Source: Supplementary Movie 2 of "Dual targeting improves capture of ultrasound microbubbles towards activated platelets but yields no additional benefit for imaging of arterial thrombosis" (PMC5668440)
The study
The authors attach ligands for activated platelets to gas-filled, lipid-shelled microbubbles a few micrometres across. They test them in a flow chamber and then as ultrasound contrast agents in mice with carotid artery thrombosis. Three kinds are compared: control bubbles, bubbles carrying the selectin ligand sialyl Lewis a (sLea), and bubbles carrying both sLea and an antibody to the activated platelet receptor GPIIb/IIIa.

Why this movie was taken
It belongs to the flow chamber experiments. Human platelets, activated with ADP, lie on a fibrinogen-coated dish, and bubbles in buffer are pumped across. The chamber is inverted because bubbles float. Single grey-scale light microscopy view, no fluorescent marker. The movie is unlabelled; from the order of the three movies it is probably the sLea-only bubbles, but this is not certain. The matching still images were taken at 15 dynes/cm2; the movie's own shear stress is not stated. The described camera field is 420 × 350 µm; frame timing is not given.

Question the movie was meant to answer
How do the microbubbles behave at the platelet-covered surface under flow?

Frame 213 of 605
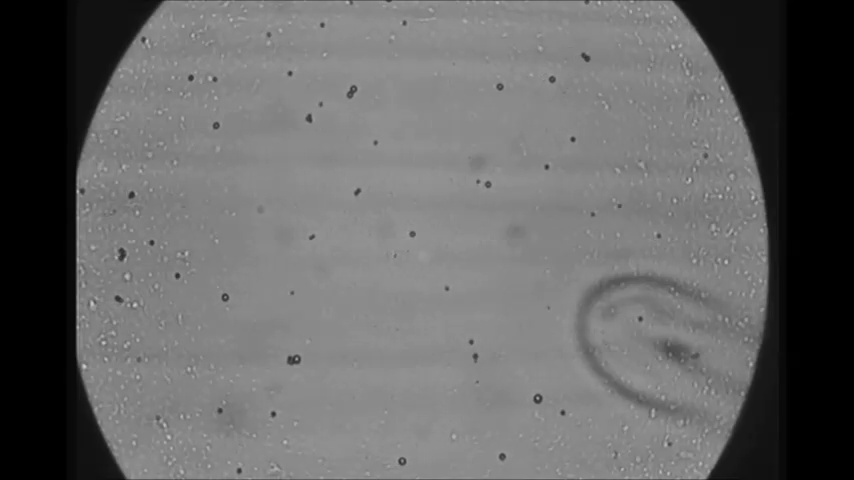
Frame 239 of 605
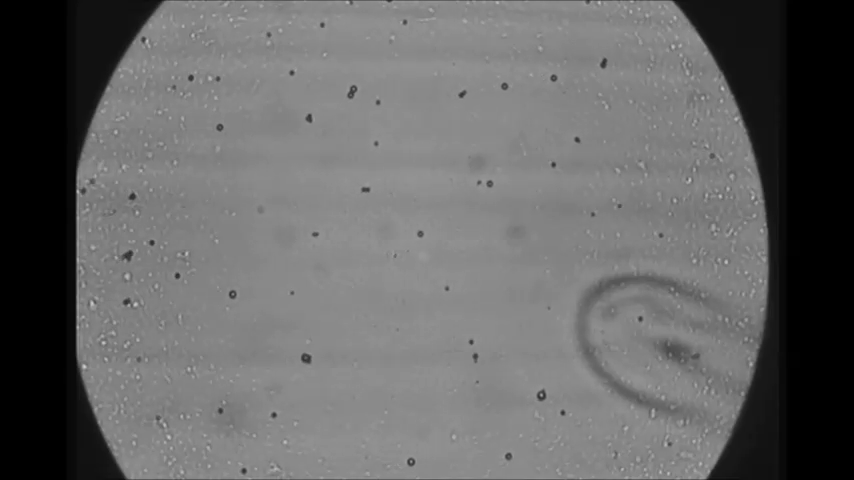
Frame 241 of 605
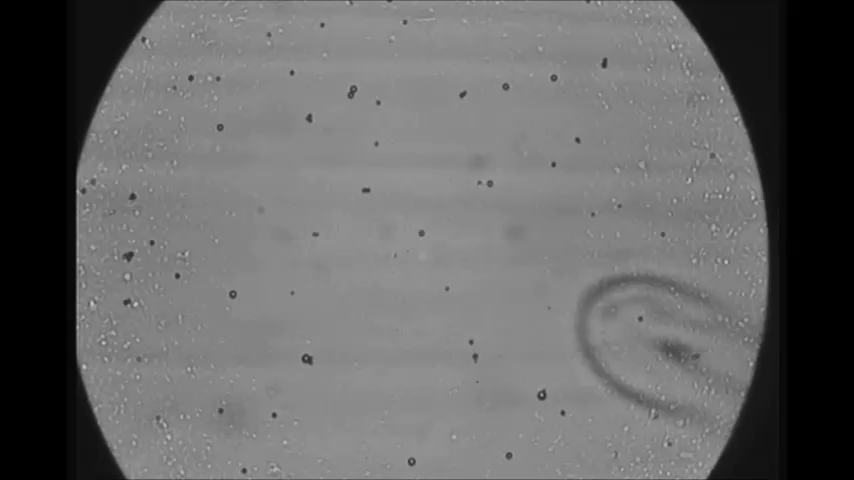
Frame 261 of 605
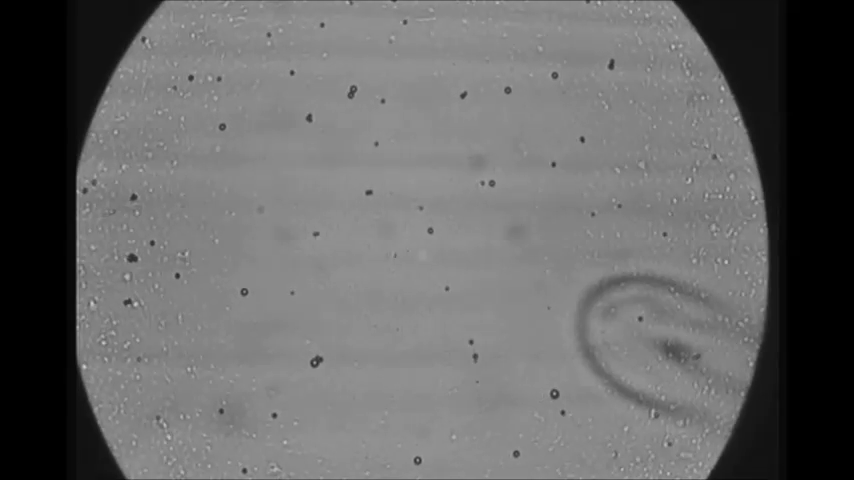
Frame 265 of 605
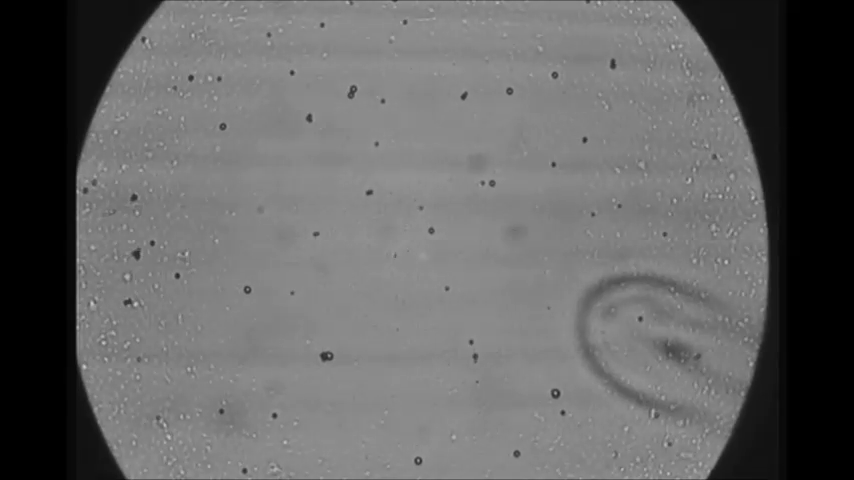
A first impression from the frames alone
A bubble held for about 100 frames starts to creep, and shifts sideways, once a tumbling clump touches it. Seen in frames: the single is almost motionless from about frame 175 to 278. The clump reaches it around frame 278 and travels past it until about frame 399. The single then leaves its site by frame 295. It creeps several of its own diameters downstream by frame 605 and shifts more than one diameter across the stream. It keeps creeping after the clump has moved away, while the nearby reference single stays fixed throughout. Established: bonds under shear can be ruptured by added load. Inference: a collision, or the clump's disturbed wake, may break a few load-bearing contacts and turn firm arrest into creep, so bubble crowding would itself limit retention. The notes did not single out this change of state.

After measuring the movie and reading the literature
A stuck bubble creeps after a near miss
One nearly stopped microbubble on a platelet-coated surface began a stop-and-go creep as a tumbling clump passed close by, but no contact was visible, and too few such passes exist to tell this from the restarts that undisturbed bubbles make by themselves.

The test this claim needs cannot be run here: many arrested bubbles touched, nearly touched or left alone, at known frame rate, shear and ligand. What follows concerns one bubble.

It arrives at frames 161-163, settles, and moves only about 1 px over 185-275. A tumbling clump swings toward it at 261-269. It shifts half a pixel by 281, takes a clear step at 283, and by the end has gone about four diameters downstream and one and a half across. A nearby single stays fixed to within a tenth of a pixel, which excludes drift.

'Touches' is not supported. In every decoded frame a strip of normal background, about half a bubble diameter wide, separates clump and single. A pair that does meet reads as merged, though it also reads the same small gap in one frame between merged ones, so brief contact in undecoded frames remains possible. The first step goes slightly toward the clump's side; steps away come at 301 and 361. The motion is jump and pause, as in many bubbles in the field.

Does the pass matter? Undisturbed arrested bubbles restart in 18 of 226 windows. After approach 2 of 9 moved, the index case included, and 1 of 8 without it. This neither shows nor excludes an effect. Shorter windows lean toward one (2 of 16 against 12 of 459, p=0.08). Single hits in the other movies also lean that way (pooled p=0.012), but I set them aside after inspection as tracking errors. Ordinary stop-and-go leads, with a flow disturbance from the clump as main rival. Bonds and flow were not measured.

Visible contact is a separate matter. Both contacts examined were followed by motion: a doublet here at frame 421 onward, and in Movie 3 a clump still to about 1 px until touched at 183-189, which moves from about 250 and slows once overtaken. Against a simple reading, the doublet had restarted once before with no near neighbour, and the Movie 3 clump waited some sixty frames. Two events found after the fact do not show cause, and nothing here measures retention.

The source paper reports slow rolling and arrest, and Figure 2f plots firm adhesion; the passages and panels seen do not treat encounters. The nearest paper opened shows microjumps and sideways pivots in neutrophils rolling on P-selectin when tethers break. The event is thus a known kind of motion seen in a bubble; only the possible role of a passing neighbour is left open.

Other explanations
1. Close-range flow disturbance adds load and breaks bonds without contact (about 30%). For: two close passes, each followed by a step. Against: of the other 8 approaches in this movie 7 were not followed by motion (one target counted twice), and the one that was involved visible contact. Flow was not measured.
2. Direct contact or an unseen link (about 10%). For: both visible contacts examined by eye were followed by motion (2 of 2, not a systematic count): the doublet at frame 421 onward, and the Movie 3 clump, still to about 1 px over frames 3-177, touched at 183-189, moving from about 250, slowing once overtaken near 450. Against: no contact seen here; the doublet had also restarted earlier with its nearest neighbour over 40 px away; the Movie 3 clump stayed put for about 60 frames after contact.
3. Drift, splice, keyframe or tracking swap (under 5%). Against: fixed reference, unbroken track, no collective jump.

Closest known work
Nearest: PMC4928115 (passages opened), neutrophils rolling on P-selectin make forward microjumps when a load-bearing tether breaks and pivot sideways when an off-centre tether takes the load. Same: jumps, pauses and cross-stream shifts without a neighbour. Differs: cells with membrane tethers, not lipid-shelled bubbles. Left as new: only a possible link between a passing neighbour and the restart, not shown here.
PMC3281875 (passages opened): local shear and drag on adherent cells depend on a neighbour's position. Differs: cells; capture rather than release.
PMC5668440 (source, passages and Figs 1-2 opened): same bubbles, rolling and arrest; no encounter analysis seen.
PMC7013535 (listing only, not opened): catch-bond rolling model.
No paper on targeted microbubbles knocked loose by others appeared in these limited title-and-abstract searches.

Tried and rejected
Release by static neighbour distance: near 1/52, far 12/481, p=1.0; counting the index case as near gives 2/53 against 11/480 in effect, p=0.38. First approach test skipped the index case through window stepping, rebuilt in a check. Measurements that favoured an effect: Movie 3 1/1 against 16/385 (p=0.04), Movie 1 1/1 against 2/135 (p=0.02), pooled without index 3/10 against 36/746 (p=0.012) and main plus Movie 3 2/8 against 34/611 (p=0.09). I set these aside because in Movie 3 the measured 2.7 px was two blobs merging while the target sat in place (it did move later), and the Movie 1 view shows debris and blurred passing bubbles, with a track that jumps and returns. This exclusion was made after seeing the result. First detector run gave no output, replaced in a check.

